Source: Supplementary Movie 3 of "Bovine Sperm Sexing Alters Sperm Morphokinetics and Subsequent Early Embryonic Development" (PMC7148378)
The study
The authors compare semen from the same Holstein Friesian bulls before and after flow cytometric sex sorting. They measure sperm movement, fertilise in vitro matured cow oocytes with sexed or conventional sperm, and film what follows.

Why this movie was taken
It is one of four full time-lapse examples, each following one presumptive zygote. The supplement lists this one as fertilised with conventional (unsorted) sperm; the main text cites Movies 3 and 4 together without saying which is which, and nothing in the frames shows the sperm type. After overnight IVF, cumulus cells were removed by vortexing and each specimen was cultured alone in a 25 µl well under oil in an EmbryoScope incubator (38.8 °C, 6% CO2, 6% O2). Single greyscale view, no fluorescent marker. Labels: 'Well 8' and a clock in hours, taken as hours after insemination, from 22.8 to 173.1 h. About 355 distinct images, so roughly 25 min apart; most images appear twice. No scale given.

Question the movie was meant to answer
Does this specimen divide and develop over about a week of culture, how far does it get, and when does its appearance change?

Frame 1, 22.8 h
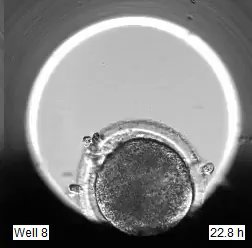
A single bovine presumptive zygote lies against the wall of its culture well, still one undivided cell at 22.8 h. Its large round cytoplasm is dark and coarsely granular, mainly because cow oocytes are packed with lipid droplets that scatter light. The zona pellucida, the glycoprotein coat that binds sperm and later holds the blastomeres together, surrounds it as a thick pale shell. A few round cells on the outer surface are probably cumulus cells that survived vortexing. Between zona and cell, mainly on one side, the perivitelline space contains granular material that could include a polar body or fragments, but I cannot identify one.

In a fertilised cow egg, sperm entry triggers calcium oscillations that complete meiosis, and two pronuclei form and replicate DNA. In other bovine IVF work, first cleavage usually comes at about 24–32 h, the embryonic genome takes over mainly at the 8–16-cell stage, and a blastocyst forms around day 7. Until then, maternal RNA and protein do most of the work.

The smooth outline, with no furrow, fits a zygote before first mitosis. It fits an unfertilised or arrested oocyte equally well, since lipid would hide pronuclei. Culture now tests whether this cell cleaves, and how far its stores and new genome carry it.

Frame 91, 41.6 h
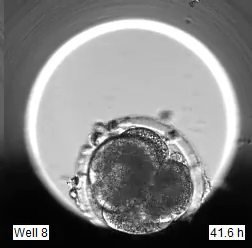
The zygote has entered cleavage. It is still one cell at 30.6 h; a furrow notches it by 31.1 h and is deep by 31.5 h. That is later than the roughly 26 h average of bovine embryos that become blastocysts (PMC3348877), but before a 32.4 h cut-off that favours them (PMC10036495). By 31.9 h a third outline caps the larger mass, and it stays distinct to 38.8 h. The zygote may therefore have divided into three almost at once, although overlap could still mislead.

The cells next rearrange at 39.6–40.0 h, and by 41.6 h about four outlines overlap, which suggests another round about 8.5 h after the first. In other embryos such short cycles have little growth, and maternal cyclins and CDK1 drive mitosis while an actomyosin ring cuts the egg's cytoplasm. Here the cells still fill about the original volume inside the zona.

Small granular bodies in the cleft are probably cytoplasmic fragments, possibly with a polar body. Cleavage argues against an arrested oocyte, though parthenogenetic activation remains possible. Meanwhile a loose body crosses from the well wall to the zona between about 29 and 41 h, slowly enough to be a crawling cumulus cell, though drift is possible.

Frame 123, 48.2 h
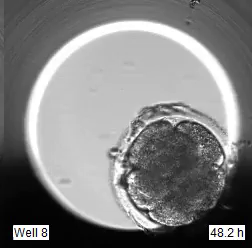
The embryo has begun another round of cleavage, probably its third. The blastomeres keep nearly the same arrangement from 41.6 to 44.9 h, as expected in interphase, when they copy DNA. By 46.2 h a new furrow indents the large cell mass, and by 47.0 h a second cleft opens on the opposite side. The furrows appearing at different times suggest that sister blastomeres divide slightly out of step, each on its own maternally supplied cell-cycle clock.

By 48.2 h the outline has about five smaller lobes, still filling roughly the same volume, so the embryo is dividing cytoplasm without evident growth. Five to eight cells is plausible, but lipid and overlap hide the deeper ones. The whole embryo also shifted and apparently rolled after 47.0 h, so I cannot match these lobes to earlier cells.

In other bovine embryos, the 8-cell stage approaches major genome activation, when the cycle usually lengthens. This specimen is probably nearing that dependence on its own transcription.

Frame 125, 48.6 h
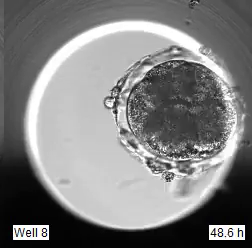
The embryo probably did not undo its cleavages here, although it now looks almost like one large cell. The deep clefts at 48.2 h have gone from the rim by 48.6 h, replaced by a smooth, nearly round outline. Over the same roughly 25 min, the whole specimen moved along the well wall and its attached cells, probably cumulus, appear in a new arrangement. Movement or rolling, perhaps with a focus change, is therefore the likeliest explanation, with blastomere boundaries now lying over or under one another in lipid-dark cytoplasm. Paler granular strips between dark patches could mark such boundaries, but I cannot count cells.

Blastomeres can fuse or reabsorb a furrow, but losing all visible clefts this quickly would be surprising. Compaction, in which E-cadherin adhesion flattens cells together, usually comes days later in cattle. I also cannot exclude handling or replacement of the specimen. This view neither confirms nor advances the third cleavage I inferred, so that cell count should stay provisional.

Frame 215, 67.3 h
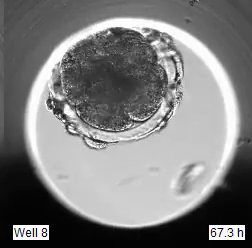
The embryo is still made of several distinct blastomeres, probably around the 8-cell stage, and its divisions seem to have slowed. Small lobes are back at the rim by 49.0–49.9 h and are clearest at 57.7 h, when about six can be seen. Their return so soon supports the view that the smooth outline at 48.6 h came from orientation, not from fusion or reversed cleavage. The embryo keeps turning inside the well, so a change in visible lobes need not mean a division, and one could be hidden.

At 67.3 h the lobes are still large, with notches between them, so the embryo has neither become a ball of many small cells nor compacted. Earlier rounds came about 8.5 and 6 h apart, yet almost 19 h pass here without a clear new one. In another time-lapse study nearly all bovine embryos that became blastocysts paused in this way, for about 41 h if the pause fell in the fourth cycle (PMC3348877), as maternal mRNAs are cleared and major transcription from the embryo's genome begins. That is probably under way here, but a developmental block at this stage, also common in vitro, would look the same so far.

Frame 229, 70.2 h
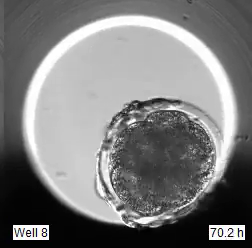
The embryo seems to stay in the same cleavage stage, carried across its well and turned rather than visibly dividing. Mammalian embryos at this stage have no means of swimming. Traction from the spread, probably cumulus, cells on its zona is the likeliest mover: the study's three other filmed specimens, with nearly bare zonae, stayed almost still in their wells, which argues against routine tray movement or flow. An elongated body on the floor keeps its place until the embryo slides over it by 69.8–70.2 h, so the embryo moves past it and does not carry it along. As the embryo turns, new faces show rounded blastomeres: about six lobes with a smaller overlapping profile at 68.6 h, and notched margins again at 69.4 and 69.8 h. Cells therefore seem to surround the whole embryo, but the small profile could be a newly divided cell or a larger one seen in part.

By 70.2 h most notches have faded after another shift, as at 48.6 h, which strengthens the view that orientation alone can hide boundaries. It is not evidence of compaction. The cell mass still fills about the same volume inside the zona. A long interphase, with the embryo's own genome probably switching on, still fits, but so does arrest.

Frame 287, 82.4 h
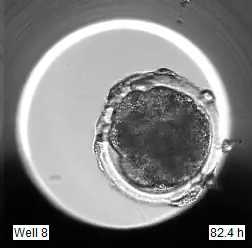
The embryo remains a collection of separate blastomeres, with no division I can follow and no cavity. Shallow clefts separate rounded cells at 72.3 and 74.4 h, and large lobes parted by deep clefts ring the margin at 81.1 h. By 82.4 h much of the outline is smoother, but notches persist on one side, so this is not convincing compaction. In bovine embryos, E-cadherin-based flattening usually follows at least one more division round, beyond 16 cells. The mass keeps turning and partly enters the shadow at the well edge, which could hide a division.

A narrow pale crescent now lies between the dark cytoplasm and the zona. It could be perivitelline space or the thin, lipid-poor edge of a blastomere. The cell mass has not grown.

No clear new round has appeared for over 30 h. That is still within a normal pause: in other bovine embryos that became blastocysts, the long fourth cycle lasted about 41 h and ended near 83 h (PMC3348877). Silence so far is therefore not evidence of arrest; failure to show smaller cells or compaction over the next day would be.

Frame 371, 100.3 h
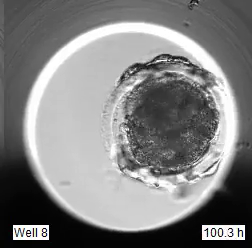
The embryo may be starting to pull its blastomeres together, but it has not clearly formed a morula. At 85.3 and 88.3 h the blastomeres still bulge separately around the rim. From 91.3 h the dark mass stands back from the zona on one side, and by 100.3 h it is rounder, with shallower notches and a somewhat smaller profile. The gap holds pale granular material, so it is not simply empty perivitelline space; fragments, excluded cells or an out-of-focus blastomere could lie there.

In other bovine embryos, E-cadherin junctions and cortical actomyosin tension draw cells into a tighter ball, usually after about 16–32 cells. An early form of that would fit here. Notches remained deep at 97.3 h, however, and earlier smooth outlines proved to depend on orientation. Shrinkage of an arrested embryo would also fit. I still see no definite new division or cavity; a tight outline that persists through further turning would favour compaction.

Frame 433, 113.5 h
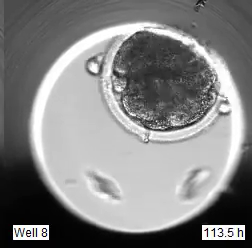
The embryo now appears to consist of smaller cells and may be trying to form a morula. At 101.6–102.8 h the cell mass is at its tightest, with a profile about a fifth smaller than at 69 h and a finely scalloped margin. Scallops finer than the bulges of two days earlier suggest a division round I could not see. First compaction at about this age is usual in cattle (101 ± 8 h, PMC3348877). The contraction does not hold: by 104.5–104.9 h the gap to the zona narrows as separate cells bulge outward again, one small granular cell or fragment protruding. By 111.4 and 113.5 h the mass has a broader, partly smoother profile pressed against the zona, with small pale bodies at one side, so compaction remains tentative. No cavity is visible.

The cells coating the zona are moving. At 104.5 h a strand runs from the zona to the floor, and by 104.9 h a body sits there, which lengthens into a spindle, so probably a cumulus cell adhered and left the embryo. A second floor body has kept one place and shape since before 60 h, so it is probably inert. By 111.0 h most of the coat has cleared from the exposed zona and dark material lies against the well wall. Such crawling, adhering cells could turn the embryo.

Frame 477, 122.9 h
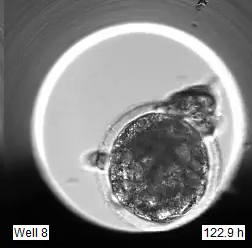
The embryo has not settled into a stable morula. Clefts deepen around its margin from 115.2 h, and at 116.9–119.5 h rounded lobes stand apart, with pale fragments or small excluded cells in the gaps, so the tentative adhesion at 113.5 h has loosened. The smooth, round mass at 121.2–122.9 h could be renewed adhesion between blastomeres, but it follows another large displacement, so orientation may again be hiding clefts. No cavity is visible.

The embryo also moves up and down the well edge. At 120.3–120.8 h it lies partly across the rim, its zona visible beyond, and by 121.2 h it is lower in the well with a granular mass outside the zona. This mass is probably a clump formed from the cumulus cells that had coated the zona. The zona's outline is obscured beneath it, so embryonic material escaping through a breach is also possible, though the embryo shows no obvious loss of volume.

The shape-changing floor cell rounds up by 116.9 h, lengthens again at 117.3–117.7 h, rounds once more and wanders; from 122.4 to 122.9 h it touches the zona. This fits a living cell repeatedly loosening and renewing its grip. The fixed floor body is covered by the embryo by 121.2 h.

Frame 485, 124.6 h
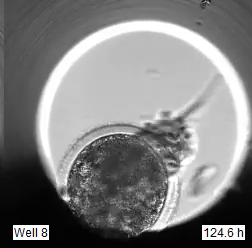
The cumulus-like clump is being drawn out as the embryo moves away from the well wall. Its short connection to the wall at 122.9 h becomes a long strand by 124.6 h, and the clump looks looser. Some of its cells have probably gripped the wall through integrins and now tether the zona. The embryo moves away from this anchor, so the strand is being stretched, or is extending and pushing, rather than reeling it in. The edge of the cell mass runs unbroken beside the clump, which makes escaping embryonic material less likely.

The fixed floor body emerges again as the embryo moves off, in its old place and shape, so it is probably inert and takes no part in the movement. The small rounded cell at the zona travels with the embryo.

The blastomeres keep a smooth, continuous rim throughout, which strengthens the case for compaction. However, the clump stays on the same side, so the embryo has mostly slid, and clefts on other faces could still be hidden. No cavity or clear expansion is visible.

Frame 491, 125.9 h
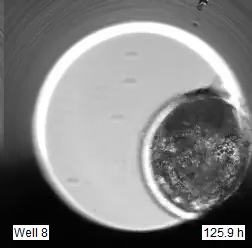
The tethered cumulus-like clump now appears to haul the embryo back toward its anchor. The strand stays long at 125.1 h, then shortens sharply by 125.5 h. By 125.9 h only a short stub joins the well wall, with the embryo pressed close to that point. Probably actomyosin in the attached cells contracts, helped by elastic recoil of the strand stretched earlier. Fluid or tray movement could also push the embryo and leave the strand slack. Still, shortening toward a fixed anchor supports cell traction as one cause of the embryo's repeated movements.

The embryo also turns as it travels: the clump becomes mostly hidden, and pale granular material comes into view between the cell mass and zona on the side away from the anchor. This is probably fragments or excluded cells on a face not seen before. Much of the rim still lacks deep clefts, which fits compaction, but the uneven far side keeps it tentative. I see no clear cavity. The fixed floor body is covered as the embryo moves over its position.

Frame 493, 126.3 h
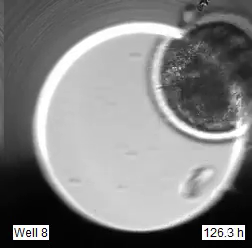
The embryo keeps moving toward its cellular anchor and is now partly out of the well. Within about 25 min it shifts by most of its own diameter, covers the place on the well wall where the strand was attached at 125.9 h, and comes to lie across the rim, with part of the cell mass and an arc of zona visible beyond it. Being lifted onto the edge fits continued pulling by contractile cumulus-like cells better than a sideways push, but the clump and strand are now hidden, so fluid or tray movement remains possible.

The fixed floor body reappears, unchanged, where the embryo had been lying. It was only covered, so it did not tow the embryo. A small rounded body at the zona is probably the travelling cell seen earlier.

The cell mass has turned again and keeps a mostly smooth, rounded rim on the visible side, with thin pale material beneath the zona. This modestly favours compaction. The pale streak toward the wall coincides with the well edge and is not evidence of a blastocoel; no expansion is visible.

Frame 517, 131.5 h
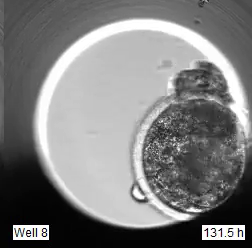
The embryo now looks more convincingly like a morula. Through repeated turning from 126.3 to 130.6 h its visible rim stays mostly free of deep clefts, and at 131.5 h nearly the whole mass shows a smooth, rounded edge close to the zona. Probably E-cadherin junctions and cortical actomyosin hold the blastomeres together, a plausible state for day 5.5 in cattle. Pale granular patches at the margin shift between views, so they could be fragments, excluded cells or lipid-poor cytoplasm. None forms a lasting cavity, and the embryo has not clearly expanded.

The embryo stays at its anchor, propped across the rim, for about four hours. Between 130.6 and 131.5 h it drops back into the well and slides along the wall, covering the fixed floor body. The cumulus-like clump reappears as a compact pad touching the wall, with a continuous pale zona between it and the embryo. That further weakens the escape alternative. Holding the embryo up for hours suggests sustained grip by the attached cells, and the sudden drop suggests that part of it was released, although a passive push is possible.

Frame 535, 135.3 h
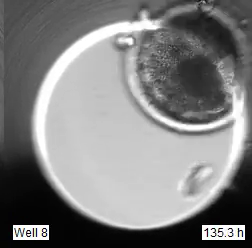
The embryo is probably being hauled up the well wall again by the cumulus-like cells attached to its zona. From 131.5 to 133.2 h the clump is progressively drawn in between zona and wall, with fine pale material along the rim. By 134.0 h the embryo has turned, and by 135.3 h much of it lies across the rim, as it did from 126.3 to 130.6 h, its zona visible beyond the well and blurred, as if raised above focus. A second climb against gravity at the same side fits integrin-anchored cells that contract by actomyosin, release and pull again. Tray or fluid movement remains possible, because the clump is no longer distinct.

The fixed floor body is exposed again as the embryo rises, unchanged, so it takes no part in the pull.

The visible rim remains smooth, consistent with a compacted morula. The dark centre and paler margins at 135.3 h could suggest regional differences, but defocus and the overlapping rim prevent me from calling a blastocoel. I see no convincing expansion or zona thinning.

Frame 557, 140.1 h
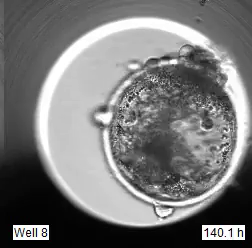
The embryo is probably becoming a blastocyst, the clearest advance since compaction. The uniformly dark morula gives way to a paler, mottled interior by 138.4 h. At 140.1 h, with the whole embryo back in the well, a broad translucent area lies beside a darker region, the cell mass fills the zona, and the zona looks thinner and somewhat wider than at 135.3 h. Tilt and defocus distorted the earlier views, so I trust the combination more than the size alone.

In other mammalian embryos, outer trophectoderm cells seal with tight junctions and pump sodium inward with Na⁺/K⁺-ATPase. Water follows, stretching lipid-laden cells into a thinner, clearer layer around a blastocoel. The darker region could be inner cell mass, but overlap could also explain it. A small dark rounded body may be an excluded cell.

The embryo drops back over the rim between 138.4 and 140.1 h, while the cumulus-like clump still bridges zona and wall. Sustained climbing therefore did not continue.

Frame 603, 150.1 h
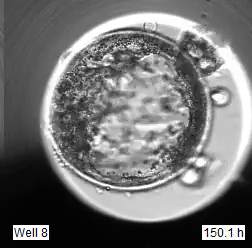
The embryo is now an expanding blastocyst, which confirms my tentative call at 140.1 h. At 141.9 h it has turned and the clear area is hard to see, but by 143.6 h a sharply bordered blastocoel appears, then enlarges through 150.1 h while the embryo hardly rolls, so orientation cannot explain it. From 141.9 to 150.1 h the whole embryo widens steadily by about 15%, roughly half again in volume if spherical, and the zona stretches visibly thinner. I see no collapse. Growth this smooth fits a sealed trophectoderm pumping fluid inward faster than it leaks.

A thick dark cell mass stays on one side of the cavity from 143.6 h, probably containing the inner cell mass, though lipid-rich trophectoderm seen edge-on could add to it. Mottling over the cavity is probably the flattened trophectoderm of the near and far walls.

The cumulus-like clump still bridges zona and well wall, yet the embryo drifts away from it to the opposite wall. The zona remains unbroken, so hatching has not begun.

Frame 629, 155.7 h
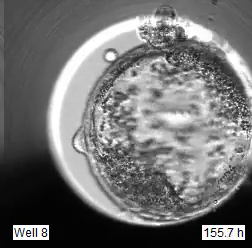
The blastocyst keeps expanding, with its trophectoderm probably still pumping fluid in faster than it leaks. The blastocoel stays broad and clear through a large move, and by 155.7 h the embryo is roughly 5–10% wider than at 150.1 h, although its position against the well edge makes this approximate. The thick dark mass, probably including the inner cell mass, persists on one side, and I see no collapse.

Between 152.3 and 153.2 h the embryo crosses to the opposite wall, pressing the cumulus-like clump between zona and rim. Contraction of its anchored cells could have pulled it there, but the abruptness also allows a passive shift.

A small dome on the zona, clear at 154.0 h, flattens to a broad-based peak by 154.8 h. The zona appears continuous beneath it, so it is probably a cumulus cell spreading on the coat. A trophectoderm bulge through a small opening would mark early hatching, but I see no breach.

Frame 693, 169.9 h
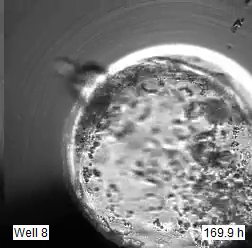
The blastocyst collapses and then refills, showing that its expansion was reversible. It is fully expanded at 157.9 h; one image later, at 158.3 h, the cell mass has pulled well away from the zona and shrunk to roughly three-quarters of its former width, with a much smaller blastocoel. The zona keeps nearly its expanded diameter but looks thicker, as if relieved of stretch. So sudden a loss fits fluid escaping through briefly opened trophectoderm junctions, perhaps helped by actomyosin contraction; the leak itself is not visible. At 160.1 h refilling is still partial, and a gap remains at 161.9 h, but by 162.8 h the embryo again fills the zona. Loss within about 25 min and recovery over about 4.5 h suggest that the trophectoderm resealed and kept pumping, rather than dying.

The small dome stays outside the zona when the embryo withdraws, so it was not a hatching bulge.

Expansion continues, and by 169.9 h the embryo is nearly as wide as its well, with a broad blastocoel. Loose bodies lie on the floor beside it at 166.8 h before it spreads over them, so some dark patches seen through it may be these, others inner cell mass. The well itself shifts in view and part of the embryo is cut off, so I cannot exclude a hidden breach; no hatching is visible.

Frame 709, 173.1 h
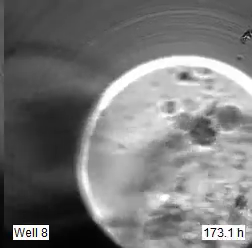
The blastocyst rises out of its well. At 170.8 h its granular trophectoderm still overlies the floor, and dark material, probably the cumulus-like clump, protrudes past the rim. At 171.2 h a large smooth arc with a pale, shell-like edge swings out over the rim on that side, as the zona did when the embryo lay across the rim near 135 h, while sharp granular cells still overlie the floor. By 171.7 h that texture is gone and a large, blurred sphere sits above focus, mostly outside the well but with a soft edge still overhanging it. It remains there to 173.1 h, shifting slightly. Traction from cumulus-like cells at the rim could have lifted it, as suspected near 135 h; a swollen embryo nearly as wide as its well would also be easily displaced.

A few round, dark bodies remain on the floor, probably cumulus cells.

I see no empty zona, and the pale edge at 171.2 h suggests that the coat left with the embryo, but part of the well is cut off, so hatching is unproven. Defocus hides whether the blastocoel persists. The recording ends with clear evidence that this specimen cleaved, cavitated, collapsed and re-expanded, reaching at least expanded blastocyst by about day 7.

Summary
A cow embryo begins on maternal RNA and protein, divides its egg cytoplasm within the zona, then must rely on its own genome to build a fluid-pumping epithelium. This specimen was one cell until 30.6 h, furrowed by 31.1 h and may have formed three cells almost at once by 31.9 h. Further rounds from 39.6 and 45.8 h gave perhaps five to eight blastomeres by 48 h. From then to about 100 h I could follow no clear new division, which fits the long cycle of other bovine embryos during genome activation (PMC3348877), although rolling and lipid could have hidden divisions. The cell mass tightened briefly at 101.6–102.8 h, loosened into lobes, clearest at 116.9–119.5 h, and looked convincingly compacted by 131.5 h. A blastocoel was likely at 140.1 h and clear from 143.6 h. The embryo then widened by about 15% between 141.9 and 150.1 h, probably as trophectoderm pumped ions and water inward. It collapsed between 157.9 and 158.3 h, refilled by 162.8 h and kept expanding until nearly as wide as its well. Meanwhile, attached cells, probably cumulus, tethered it to the well wall, and it repeatedly came to lie across the rim. By 171.7 h it had risen mostly out of the well.

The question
The movie answers this clearly for development to blastocyst, and only partly for the endpoint. The specimen divides (about 31 h), becomes a probable morula (131.5 h), and cavitates and expands (143.6–157.9 h). Its main changes in appearance are cleavage, smoothing of the rim, clearing at 138.4–140.1 h, and collapse with refilling at 158.3–162.8 h. Exact cell numbers and the start of compaction remain uncertain. It reaches at least expanded blastocyst, but from 171.7 h it is a blurred sphere above focus, so neither hatching nor final health can be judged. One embryo cannot show any effect of sperm sorting, and the frames do not identify the sperm.

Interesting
1. Residual cumulus cells may move the embryo. A clump's strand lengthened by 124.6 h, then shortened by 125.5–125.9 h as the embryo approached its anchor and then lay across the rim. The study's three other filmed specimens, with nearly bare zonae, barely moved. I am confident in tethering and moderately confident in active pulling. Test by removing the cells completely or inhibiting myosin in them, with empty zonae carrying cumulus as controls and tray motion recorded.

2. The blastocyst collapsed within about 25 min and recovered over about 4.5 h. I am confident of the event, not its cause: junctional leakage, contraction, or an unseen zona breach. Test with fluorescent dextran entry, live junction and myosin reporters, and denser focal stacks.

3. An unequal, possibly three-cell first cleavage (31.1–31.9 h) and later pale bodies outside the cell mass did not prevent blastocyst formation, although in other bovine embryos such divisions lower its odds (PMC10036495). Abnormal cells may have been excluded, but this is speculative, as the bodies could be fragments. Test by labelling nuclei, tracking lineages at low light dose, and comparing chromosomes of excluded and retained cells.

